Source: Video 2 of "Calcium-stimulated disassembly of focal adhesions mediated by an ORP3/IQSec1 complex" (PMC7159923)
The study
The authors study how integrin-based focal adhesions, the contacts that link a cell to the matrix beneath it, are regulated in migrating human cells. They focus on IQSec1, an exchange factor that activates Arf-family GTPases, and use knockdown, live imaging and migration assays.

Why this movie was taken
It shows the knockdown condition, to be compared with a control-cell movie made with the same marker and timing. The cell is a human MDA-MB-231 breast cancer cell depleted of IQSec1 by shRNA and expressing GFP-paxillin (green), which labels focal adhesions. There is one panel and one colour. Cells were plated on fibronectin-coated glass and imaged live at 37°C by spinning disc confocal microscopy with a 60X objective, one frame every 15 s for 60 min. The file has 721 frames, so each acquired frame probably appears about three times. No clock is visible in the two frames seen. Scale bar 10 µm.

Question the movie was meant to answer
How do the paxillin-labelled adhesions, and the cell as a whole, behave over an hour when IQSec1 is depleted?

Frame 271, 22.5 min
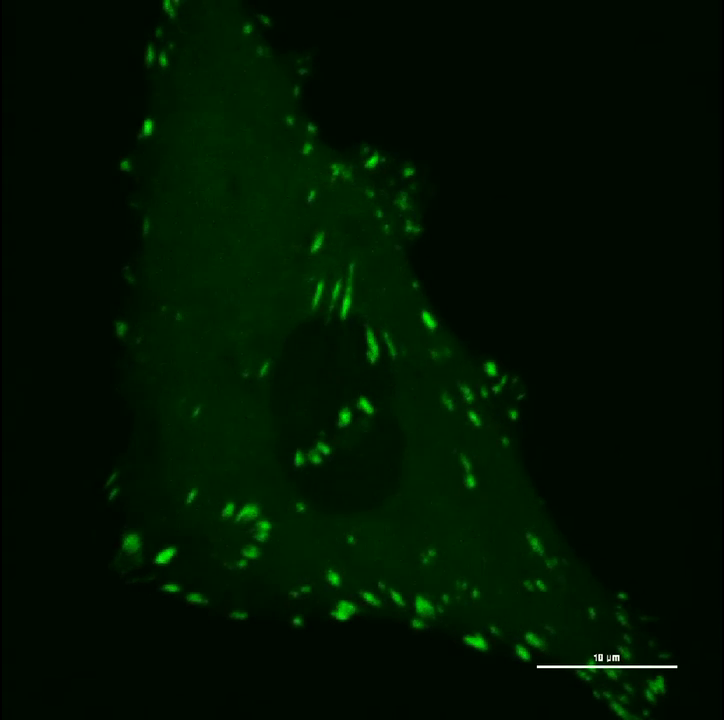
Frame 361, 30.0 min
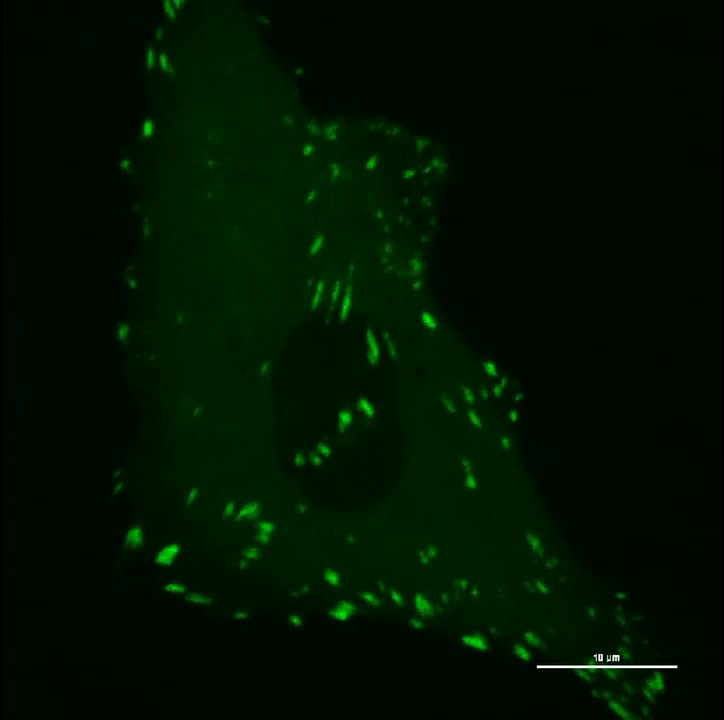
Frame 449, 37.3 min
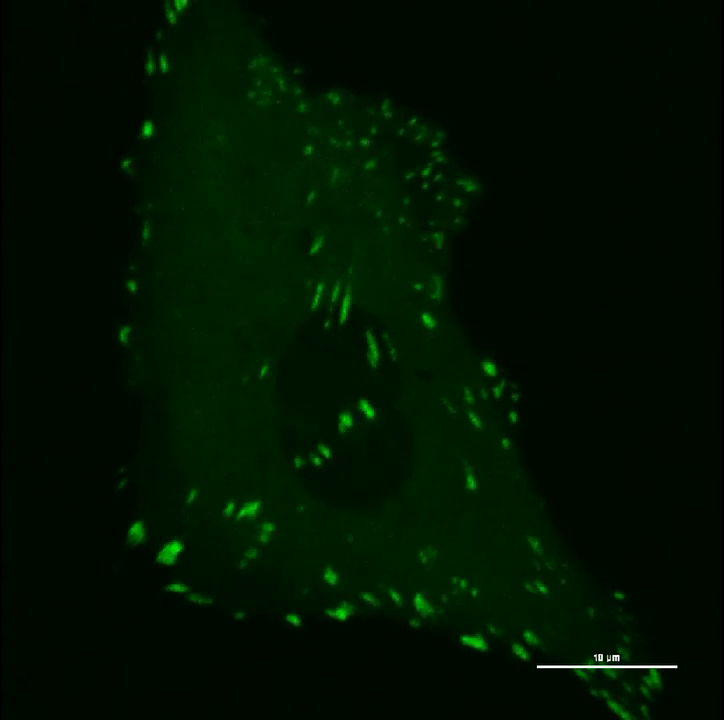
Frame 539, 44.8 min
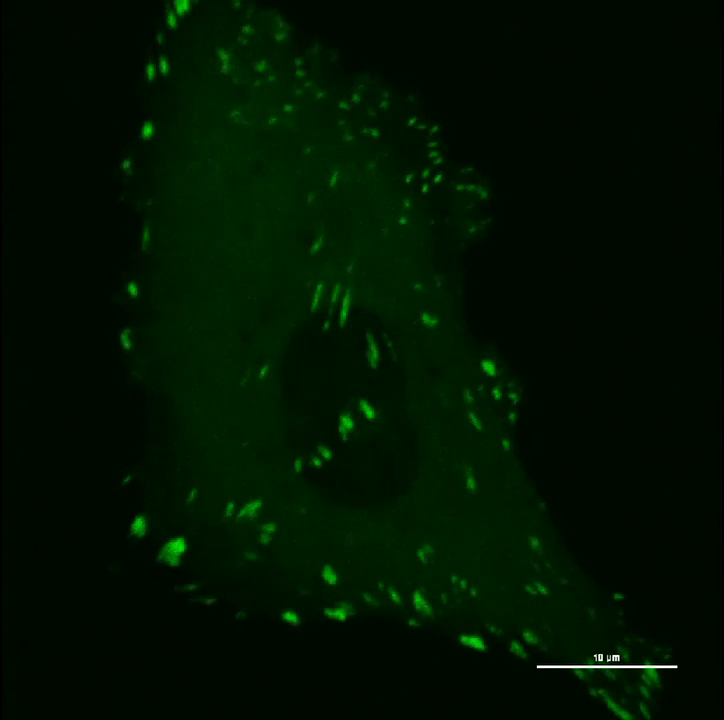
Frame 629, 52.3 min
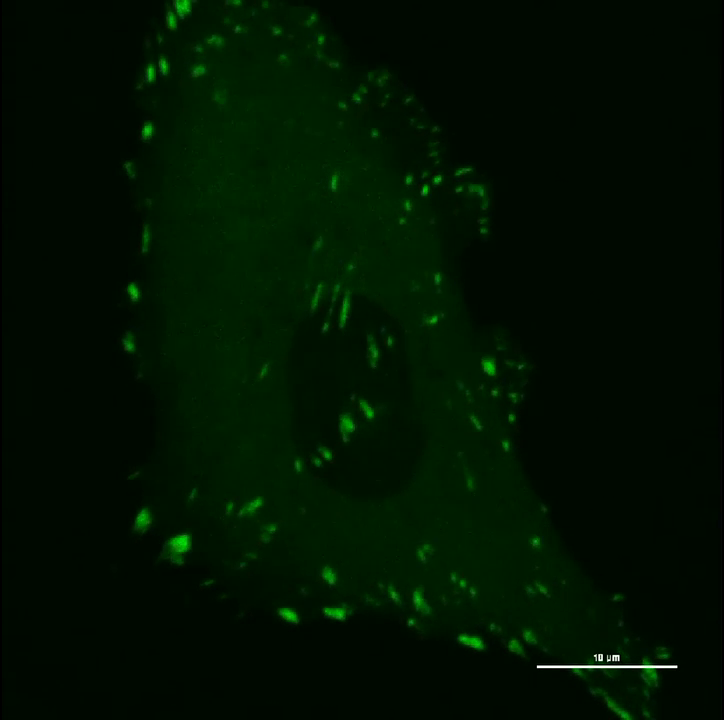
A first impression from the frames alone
A paxillin patch becomes an expanding ring and then scatters into arcs and puncta. Seen: puncta appear at the arm margin by about 34-35 min, form a cluster and then a ring about 3.5 µm across with a dim centre by about 39 min, and spread as separate arcs and puncta by 42-46 min. Known: ordinary focal adhesions usually do not assemble as outward-moving rings, whereas podosome or invadopodial rosettes and ventral actin waves can. Inference: the depleted cell may still launch an Arf-linked or phosphoinositide-driven ventral wave, using residual IQSec1 or another exchange factor. This is a different adhesion programme from the long-lived anchors.

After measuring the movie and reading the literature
Expanding adhesion ring in one IQSec1-depleted cell
In one breast cancer cell depleted of IQSec1, one small patch of the adhesion protein paxillin opened into a ring that widened at roughly 0.3-0.5 µm per minute in most directions and broke into short-lived spots, resembling the ventral rosettes already described in this cell line.

What cannot be tested comes first: no actin, cortactin, Arf6 or lipid marker was imaged, there is one depleted cell, and no rescue. Structure identity and mechanism are therefore inferred.

What is seen is solid. Just inside the margin, puncta appear at 34.3 minutes, form a bright patch, and open into a lopsided ring whose centre fades. The front moves at 0.34-0.53 µm/min in six of eight directions, one of them loosely, and hardly at all in the other two. It splits into two lobes and then scattered spots. Each place is lit for one to three minutes while nearby anchors last tens of minutes, with steady anchor brightness. An automatic search confined to membrane already beneath the cell ranks this site first in the movie at 0.76, but the control movie reaches 0.69, so radial order alone is weak evidence. The better evidence is that the seed clears while the front runs into existing cell body beneath a nearly still edge.

This is one ring. Four other interior patches in the same cell stayed at or below 2.5 µm² and faded.

The adjacent edge advanced after the ring, gaining 14.4 µm² between 40 and 46 minutes. Yet the neighbouring sheet gained as much earlier with no ring noted, so a causal link is not shown. The late scatter of puncta probably is ordinary adhesion under a new protrusion.

Of three other movies opened, one shows a similar event. In video 4, a cell not depleted of IQSec1 but overexpressing ORP3, a smoother paxillin ring grows at 0.42 µm/min. The paxillin/ORP3 ratio carries a moving peak too, arguing against thickness alone, although it fades by seven minutes. Video 1 shows none by eye, over only about 25 minutes of distinct frames. The ring is thus not peculiar to depletion, and frequency cannot be judged.

The source paper calls this cell non-motile; the passages read and the figures that show this experiment do not report the ring. The kind is known: MDA-MB-231 cells make paxillin-associated ventral rosettes that spread, vanish in minutes and depend on ARF6; U2OS cells make faster adhesive waves.

A ventral rosette or adhesive wave is the best reading, about 70%. What remains new is small: one such ring in a cell depleted of an exchange factor linked to ARF6. About 13% of the mRNA remains, and other exchange factors could act. Counting rosettes with cortactin and paxillin in control, knockdown and rescue cells would decide it.

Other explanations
1. Nascent adhesions of a spreading lamella that happen to form a circle (20%). For: neighbouring sheet adhesions give radial order up to 0.74 and brief dwell; control video 1 gives 0.67-0.69 even inside its footprint; after 41 min the outer arc moves with a protruding edge. Against: from 34 to 40 min the edge is nearly still and the front runs into existing cell body while the seed clears.
2. Degradative invadopodia or a classical podosome rosette (5%). For: ring of puncta. Against: 1-3 min local dwell; classical long-lasting invadopodia exceed 1 h. Degradation not imaged.
3. Focus, ruffle or thickness artefact (5%). Against: sub-micron puncta, flat anchors. The video 4 ring is smoother, but its paxillin/ORP3 ratio peak argues against thickness.
4. An effect specific to IQSec1 depletion (a cause rather than a structure, so separate from the above; under 10%). Against: a similar ring in 1 undepleted cell, and rosettes in 14% of parental cells in print. Frequency cannot be compared with one cell per condition.

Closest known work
Nearest, PMC4370635 (opened, keyword passages): SAME - MDA-MB-231 ventral rosettes, expanding as waves, gone in minutes, paxillin associated, often merging with the edge; 14% of parental cells, about 1.7 rosettes/h with control siRNA; ARF6 knockdown lowers frequency; GEP100/BRAG2 (=IQSec1) named as an ARF6 activator. DIFFERS - gelatin, cortactin as live marker; the passages read report no IQSec1 knockdown. LEFT AS NEW: only one live example of a similar ring in one IQSec1-depleted cell on fibronectin.
PMC3206032 (opened, keyword passages): SAME - paxillin-containing adhesive actin waves. DIFFERS - U2OS, faster, described as not ring-like.
Not opened, abstract only: PMC5765046 (rosette fission); PMC5599537 (STIM1 and podosome rosettes); PMC7955138 (IQSEC1 variants, ARF5/6 and phosphoinositides).

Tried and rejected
Went against the reading: unrestricted radial scan did not separate the ring from edge protrusion (KD sheet 0.70-0.74; control 0.66). Footprint-restricted scan in control video 1 still gave 0.61-0.69 at two regions. Earlier control runs with a wrong 0.6 min step (maximum 0.48) are discarded: video 1 holds only about 25 min of distinct frames if 15 s apart, against 60 min in its caption. The video 4 scan used a wrong mask, did not find the diffuse ring, and is not used; the radial profile and ratio are. The moving ratio peak in video 4 weakens with time and is gone by 7 min. Four other interior patches in the knockdown cell did not expand into rings, and the edge by the ring gained only 1.8 and 2.3 then lost 3.8 and 1.1 µm² per 6 min from 10 to 34 min, so those patches were not followed by marked protrusion there. The sheet protruded without a ring noted. The lower-left circle of large adhesions is a slow, in-place disassembly, not counted.

